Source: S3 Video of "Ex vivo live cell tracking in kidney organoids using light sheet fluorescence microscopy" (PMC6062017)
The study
The authors dissociate E13.5 mouse embryonic kidneys, re-aggregate the cells into organoids, and film these live by light sheet microscopy to follow labelled cells and developing kidney structures.

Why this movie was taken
It is a live time series of an organoid made from Wt1-GFP reporter kidneys, used for automated cell tracking. It is probably the paper's "Experiment 1", though the caption does not say so. The organoid was cultured for 24 hours after re-aggregation, pre-stained with PNA, and embedded in an agarose-gelatine gel in medium with a low concentration of PNA. Green: cells expressing GFP from the Wt1 promoter. Red: rhodamine-labelled peanut agglutinin (PNA), marking basement membranes. The very bright round objects are fluorescent beads in the gel, used as reference points, not cells; their nominal colour is green. Single panel, maximum intensity projection of a z-stack. One frame every 30 min, printed clock 0.0 to 15.0 hr. A scale bar is drawn, but its length is not stated.

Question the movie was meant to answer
Where are the Wt1-GFP cells and the PNA-labelled structures in the organoid, and what, if anything, changes in them and in the organoid over time?

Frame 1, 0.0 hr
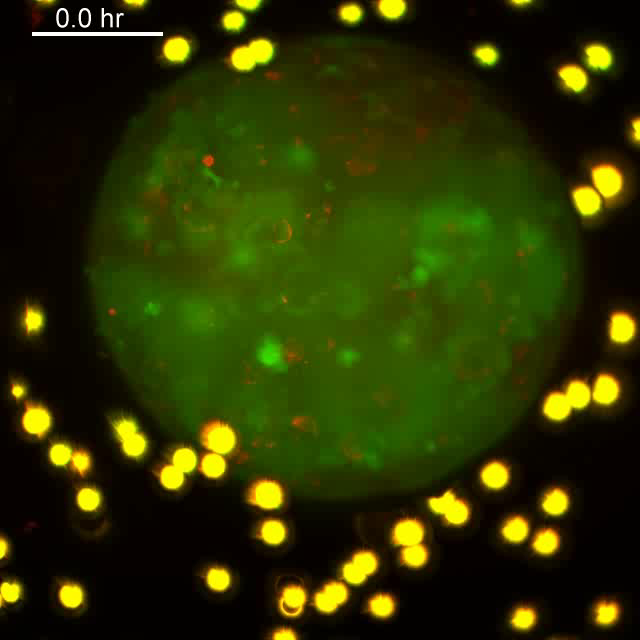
The organoid is a kidney rudiment rebuilding itself. E13.5 kidney was reduced to single cells, mixing nephron progenitors, ureteric bud epithelium and stroma, and 24 hours after re-aggregation the cells have already cohered into a smooth, rounded mass roughly 350 µm across. In the intact embryonic kidney, Wt1 is expressed at modest levels in the cap mesenchyme, rises as progenitors condense and become epithelial, and peaks in podocytes. Dissociated embryonic kidney is known to self-assemble into kidney-like tissue arranged around collecting duct epithelium (PMC4357899). Each epithelium lays down a basement membrane, which PNA reports, so the film can test whether Wt1 cells gather, move or change expression around such structures.

At this point the organization looks early and uneven. Wt1-GFP is spread weakly through most of the organoid, with brighter patches on both flanks and a few compact bright spots. The patches are probably clustered progenitors or early nephron condensates; the brightest spots could be high-expressing cells, small clumps or dying autofluorescent cells. PNA marks scattered specks, short arcs, one clear small ring and several fainter rounded profiles, so some epithelia are probably already enclosed, but there is no continuous tubule outline. This first frame is coarsely compressed, so thin outlines may be hidden. Depth is collapsed in this projection, so overlap does not prove contact. The gel's beads provide fixed references for separating cell movement from drift.

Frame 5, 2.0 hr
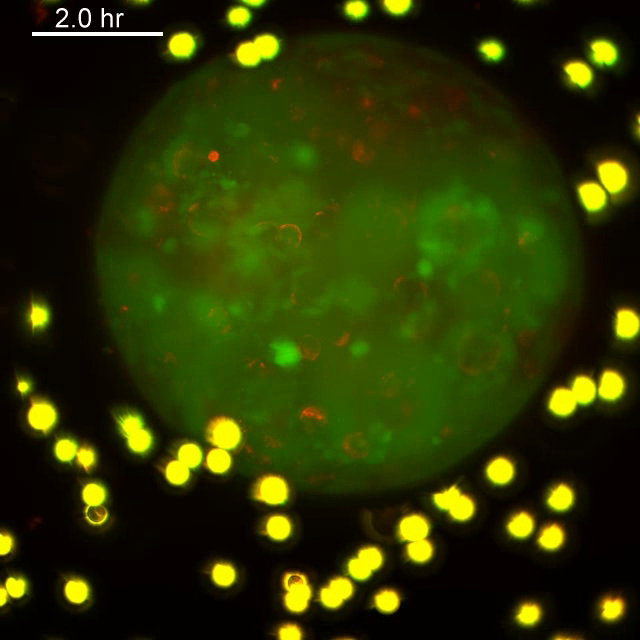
The organoid already holds enclosed epithelial structures, and PNA is now showing them clearly. Several rounded profiles stand out: a larger ring on one flank, small ones near the lower margin and one beside the brightest Wt1-GFP cluster. Most are visible by 0.5 to 1 hr, so they were probably present from the start and hidden by the poor first frame, rather than built in two hours. They are probably basement membranes around epithelial vesicles or tubules cut across. A bead gradually coming into focus suggests that the imaged depth is also shifting.

The broad Wt1-GFP patch on the same flank as the large ring now resolves into a rough collar around a dimmer centre with faint PNA. In the intact kidney, cap mesenchyme surrounds ureteric bud tips like this, though a projection cannot confirm that here.

The brightest cluster shifts inward about 5 µm beyond the bead drift. Its neighbouring PNA profile and other PNA outlines on that side move the same way, while the rings near the collar hardly move, so a whole region of tissue is shifting and these cells need not be crawling individually. The organoid stays cohesive and rounded, with no clear growth.

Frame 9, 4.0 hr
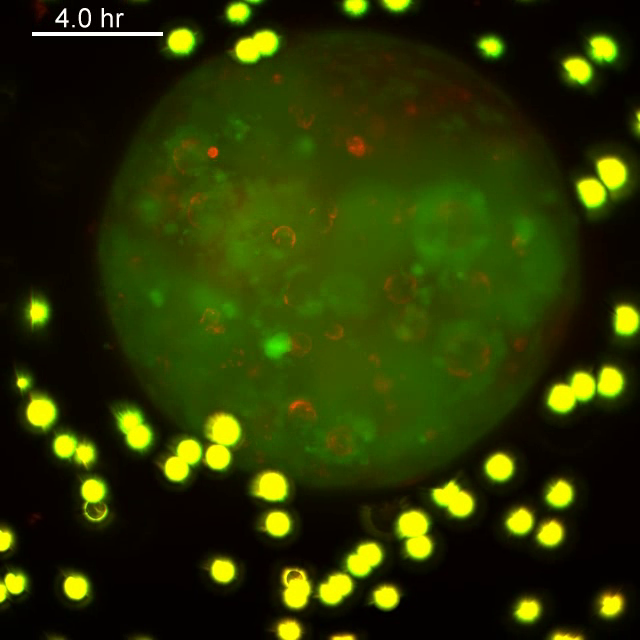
The organoid is moving as a connected tissue. Measured against the beads, the brightest Wt1-GFP cluster, its PNA neighbour, the collar and several PNA rings swing together by about 6 to 9 µm between 2.5 and 3.5 hr, back across the direction the cluster took earlier, then partly return by 4 hr. The cluster's earlier inward shift was therefore not sustained migration. PNA outlines on the opposite upper flank move least, so the motion is graded, which suggests slow rocking or internal shear of cohesive tissue. One round PNA dot beside those outlines stays exactly fixed relative to the beads; it is probably a particle held in the gel and not part of the tissue.

PNA outlines become more complete: one central arc nearly closes, and a ring below the collar grows clearer. Basement membrane may be being assembled around epithelium, but rocking could bring rings into view, and lectin still arriving from the medium could sharpen membrane that was already there. Wt1-GFP now forms a smoother collar and a faint halo around the larger PNA ring, consistent with progenitors around epithelium. One isolated Wt1-GFP spot near the brightest cluster fades from view; its cell may have moved out of view, lost signal or died. The organoid shows no growth.

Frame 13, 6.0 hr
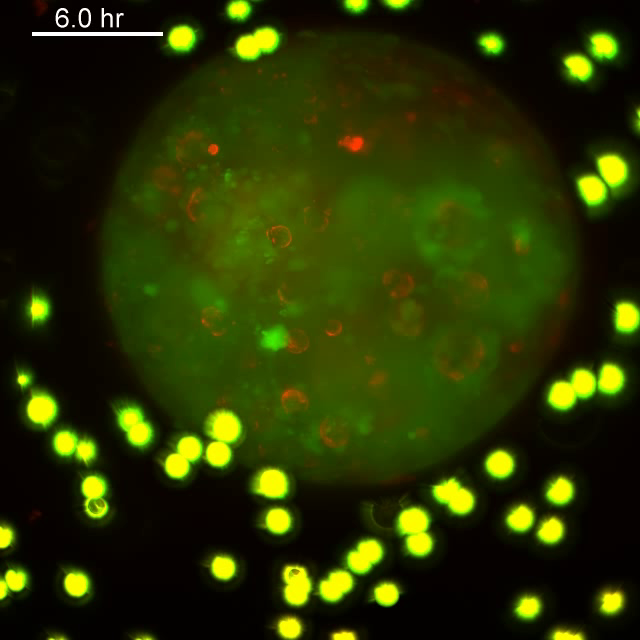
Epithelia wrapped in basement membrane are becoming easier to recognise, in two different arrangements. Inside the Wt1-GFP collar, PNA now traces a bright arc on one side with a faint loop continuing from it, an incomplete outline that modestly strengthens the reading of progenitors surrounding an epithelium, perhaps a ureteric bud tip. Nearer the centre, by contrast, a compact Wt1-GFP body lies within a faint PNA outline. If that overlap is real in depth, it could be a young nephron vesicle, since Wt1 persists as progenitors epithelialise. The arc below the collar also broadens into a ring, by assembly, by further lectin binding or by turning into view.

The tissue keeps shearing slowly. Against the beads, the lower rings and the larger flank ring shift most, while PNA structures on the opposite flank barely move. The brightest Wt1-GFP cluster still travels with its PNA neighbour, though its edge becomes more ragged, perhaps as its cells rearrange.

Wt1-GFP begins to fade across the organoid, by about 6% in two hours, and the collar dims somewhat more. Small Wt1-GFP specks appear in the opposite flank while a bright spot below the collar disappears. Cell movement through depth, changing reporter level or death could explain this turnover. The organoid shows no clear growth.

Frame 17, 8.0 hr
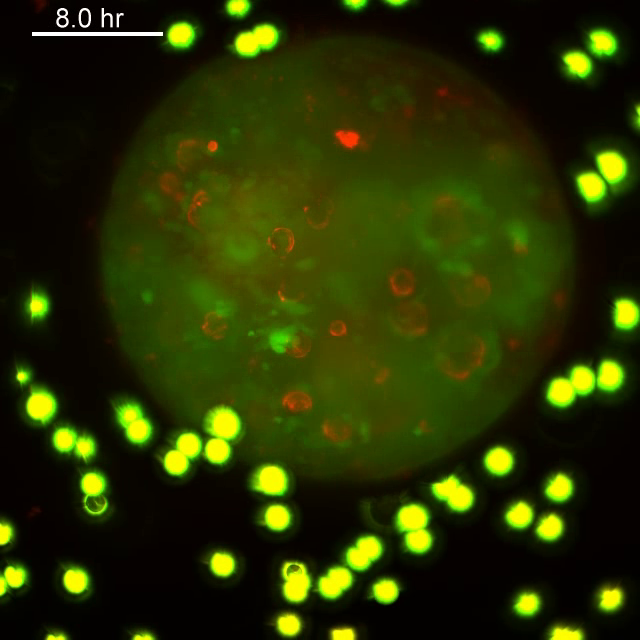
Wt1 cells are taking up position against an epithelium. Just below the collar, a faint Wt1-GFP band resolves by 8 hr into two bodies about 12 µm apart, each about the size of a cell or two, beside a PNA ring. The nearer lies just outside the ring, about 16 µm from its centre. Progenitors may be approaching the epithelium, though overlap in depth is unproven. PNA closes this ring and the small one beside the brightest Wt1-GFP cluster, and traces an open ring near the upper centre. Assembly is possible for some, but accumulating lectin or turning into view could do the same.

The brightest cluster loosens slightly, becoming dimmer with streaks and specks nearby, and now overlaps its PNA neighbour. The two no longer move quite together, so local motion adds to the tissue's motion, which swings back and forth by about 5 µm in this interval. In the opposite flank, fine specks give way to a rounded Wt1 patch with a dimmer centre, perhaps a new condensate.

The proposed nephron vesicle now looks less secure: its Wt1-GFP fades within two hours while PNA strengthens. GFP usually outlasts promoter shutdown, so the Wt1 cells probably shifted in depth. The collar is patchier and dims along with the general Wt1-GFP haze. The organoid does not grow, and its faint outline may have tightened slightly.

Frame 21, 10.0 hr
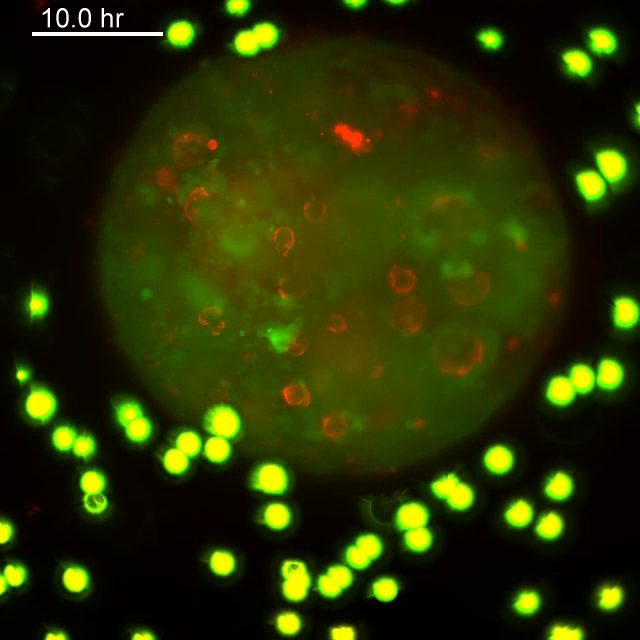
Two Wt1 bodies are closing on the epithelium below the collar. Both brighten and become rounder, and the nearer moves from about 16 to 12 µm from the PNA ring's centre, so that it now overlies the rim. They stay about 14 µm apart, so they are not yet condensing together. Nephron progenitors in kidney explants are known to be a motile population (PMC6363379), so these may be cells moving relative to their neighbours, though a projection cannot tell whether they touch the ring.

The epithelia are being remodelled unevenly. PNA nearly closes the formerly open upper-central profile into a small ring, and outlines the ring below the collar and one near the lower margin more sharply. Meanwhile the isolated central ring narrows but stays open on one side, and another on the far lower flank breaks into short segments. Basement membrane may be assembled in some places and broken down in others, but epithelia turning through the imaged depth could give the same mixture. The earlier ring closures are therefore weaker evidence for new assembly.

The brightest Wt1 cluster stays together while some surrounding streaks fade, so its loosening has not led to dispersal. The rounded Wt1 patch in the opposite flank persists while the surrounding GFP fades. Relative to the beads, the lower rings and lower margin shift inward, consistent with continued shear and perhaps slight compaction. There is no growth.

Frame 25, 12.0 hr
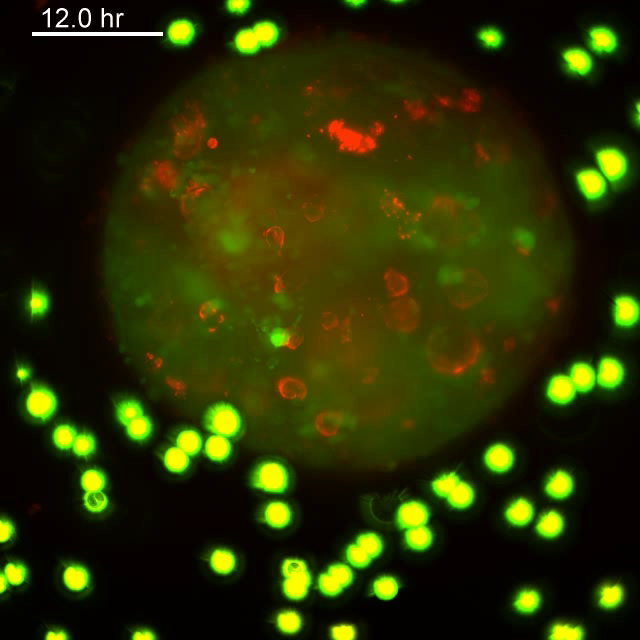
The brightest Wt1 cluster is compacting. Between 10 and 12 hr its bright area falls by about a third while its total GFP falls only by about a tenth, so nearly the same material is drawn into a small, rounded body against its PNA-ringed neighbour, with thin Wt1-GFP strands fanning from it at the end. Wt1 cells may be condensing beside an epithelium, but dying cells also round up and leave fragments. The two Wt1 bodies below the collar also draw together, from about 14 to 8 µm apart, and remain on the rim of their PNA ring, standing out as the tissue around them dims.

PNA now accumulates in a different form. The large clump near the upper margin grows, specks beside the collar build up steadily, and irregular patches appear near the edges, so that bright PNA area roughly doubles. These granules lack an epithelial outline, so they may be matrix fragments, or debris binding lectin from the medium. Meanwhile the central ring collapses to a filled arc and the upper-central ring fades, but inside the thinning collar PNA now closes a large oval outline.

Inner rings swing one way by about 6 µm until 11.5 hr and begin to return by 12 hr, while a Wt1 patch on the collar flank shifts the opposite way, which favours rocking or rolling through depth over simple compaction. There is still no growth.

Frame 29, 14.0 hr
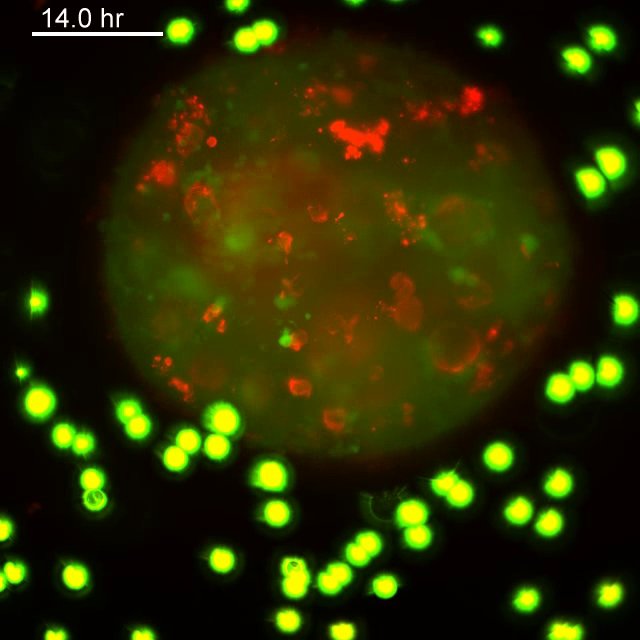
The brightest Wt1 cluster is losing its cells or its GFP. Its total GFP falls by about half between 12 and 14 hr, and what was a rounded body becomes a lobed remnant about the size of one cell with small specks around it, while its PNA neighbour becomes denser. The earlier condensation reading now looks less likely; cell death, dispersal or movement out of view fits better. The pair of Wt1 bodies below the collar behaves differently: the larger stays bright, and the smaller, dimmer one now lies within the PNA outline in projection, about 8 µm from its centre. A cell may be moving onto or into this epithelium.

Several small epithelia seem to be losing their enclosed form while larger ones hold. The PNA ring on the flank opposite the collar crumples into two lumps, the open ring near the lower margin shrinks to a filled body, and the central profile opens into an arc by 13 hr, then folds into a compact knot. Vesicles may be collapsing, with their basement membrane crumpling, although rotation could contribute. The largest ring persists, as does the outline inside the former collar, so the loss is not general.

PNA granules keep thickening, more than doubling in area, probably through lectin uptake or binding to debris. Inner structures swing back together by about 5 µm, reversing their earlier motion, so the tissue rocks and does not drift steadily. The organoid shows no growth.

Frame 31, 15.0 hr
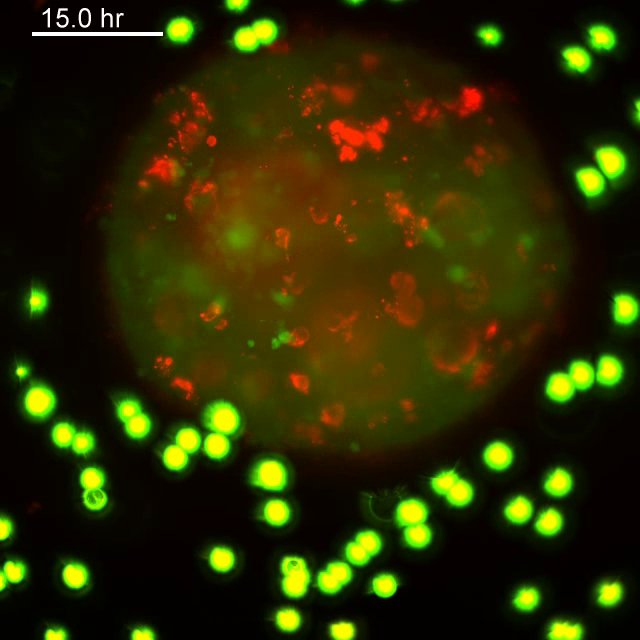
The brightest Wt1 cluster is now breaking up. A ragged Wt1-GFP strand appears beside the compact body at 14.5 hr, and by 15 hr the body has dimmed into several small lobes, with a separate speck farther off. Total GFP in the pieces is about what it was at 14 hr, so the material has divided rather than vanished in this last hour. That fits cell fragmentation better than condensation, though loosely attached cells could also be moving apart.

Its PNA neighbour, which had looked increasingly dense, reads again as a ring, thin on one side, so that densening was probably partly a change of view. In contrast, the PNA oval on the upper flank opposite the collar shortens and breaks into clumps while the irregular Wt1 patch above it fades. The largest ring, the outline inside the former collar and the brighter diffuse Wt1 patch beside the oval persist. Below the collar, the larger Wt1 body remains bright at the edge of its PNA ring, while the smaller one fades within the outline and the ring itself becomes creased.

The film ends with no growth and no continuous tubule network. Wt1-GFP across the organoid is about a third weaker than at the start, and local remodelling continues within a cohesive mass.

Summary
The organoid is dissociated embryonic kidney rebuilding itself; such tissue is known to self-assemble around collecting duct epithelium (PMC4357899). At the start a cohesive mass about 350 µm across held patchy Wt1-GFP, and by 0.5 to 1 hr PNA showed several rings, probably epithelia already enclosed. To 8 hr these outlines grew clearer, by assembly, by lectin arriving from the medium or by turning into view. A Wt1-GFP collar was smoothest at 4 hr, with a partial PNA outline inside by 6 hr that closed by 12 hr, as might be expected of progenitors around a ureteric tip. Below it, two Wt1 bodies moved onto a PNA ring from 7 to 14 hr. Relative to the beads, inner structures rocked back and forth together by about 5 to 9 µm. From 10 hr, small rings opened or collapsed while larger ones persisted. The brightest Wt1 cluster compacted by 12 hr, lost half its GFP by 14 hr and broke into lobes by 15 hr. PNA clumps accumulated, mainly after 8 hr. General Wt1-GFP fell by about a third. The organoid did not grow; its outline shrank by about 6% in radius.

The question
The movie answers this partly. Location is reasonably clear in projection: Wt1-GFP is diffuse, with patches on both flanks, a collar around a PNA-labelled profile (4 to 8 hr) and a bright cluster beside a small PNA ring. PNA structures are scattered rings and arcs, best seen at 8 and 12 hr, without a continuous tubule network.

Change is also clear: rings sharpen and later deform, Wt1-GFP dims from about 4 hr, and PNA granules multiply (compare 4, 12 and 15 hr). The causes are not resolved. Uniform bleaching alone is unlikely to explain the dimming: one Wt1 patch opposite the collar stays bright, the beads do not dim in that channel, and another Wt1-GFP organoid filmed for 15 hr keeps its signal. Changing depth or cell death could contribute. Collapsed depth prevents proof of contact, and cell identities, divisions and deaths cannot be established.

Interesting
First, the nearer of two Wt1 bodies below the collar shifts from about 16 to 8 µm from its ring's centre between 8 and 14 hr, while the tissue rocks as a whole. I am confident of the relative motion, unsure whether the cell enters, overlies or is carried past the epithelium. Nephron progenitors are motile in explants (PMC6363379). Tracking it in the full z-stack relative to the ring, with and without a myosin inhibitor, would separate active migration from tissue motion.

Second, the Wt1 collar is reduced by 15 hr to faint patches and a few compact bodies, while the PNA outline inside it remains. Progenitors may disperse, die or condense into nephron precursors. I am fairly sure of the loss, unsure of its cause. Following single cells, then staining for Six2, Pax8 and cleaved caspase-3, would separate these.

Third, PNA builds up as irregular clumps, mostly in the upper half and near the edges. This could be lectin bound to dying cells, endocytosed lectin or shed matrix. The fixed beads do not brighten with it, so the build-up is real; its nature is not known. Similar clumps occur in the study's other PNA-labelled organoids. Laminin staining, a death dye, and organoids without PNA in the medium would test it.

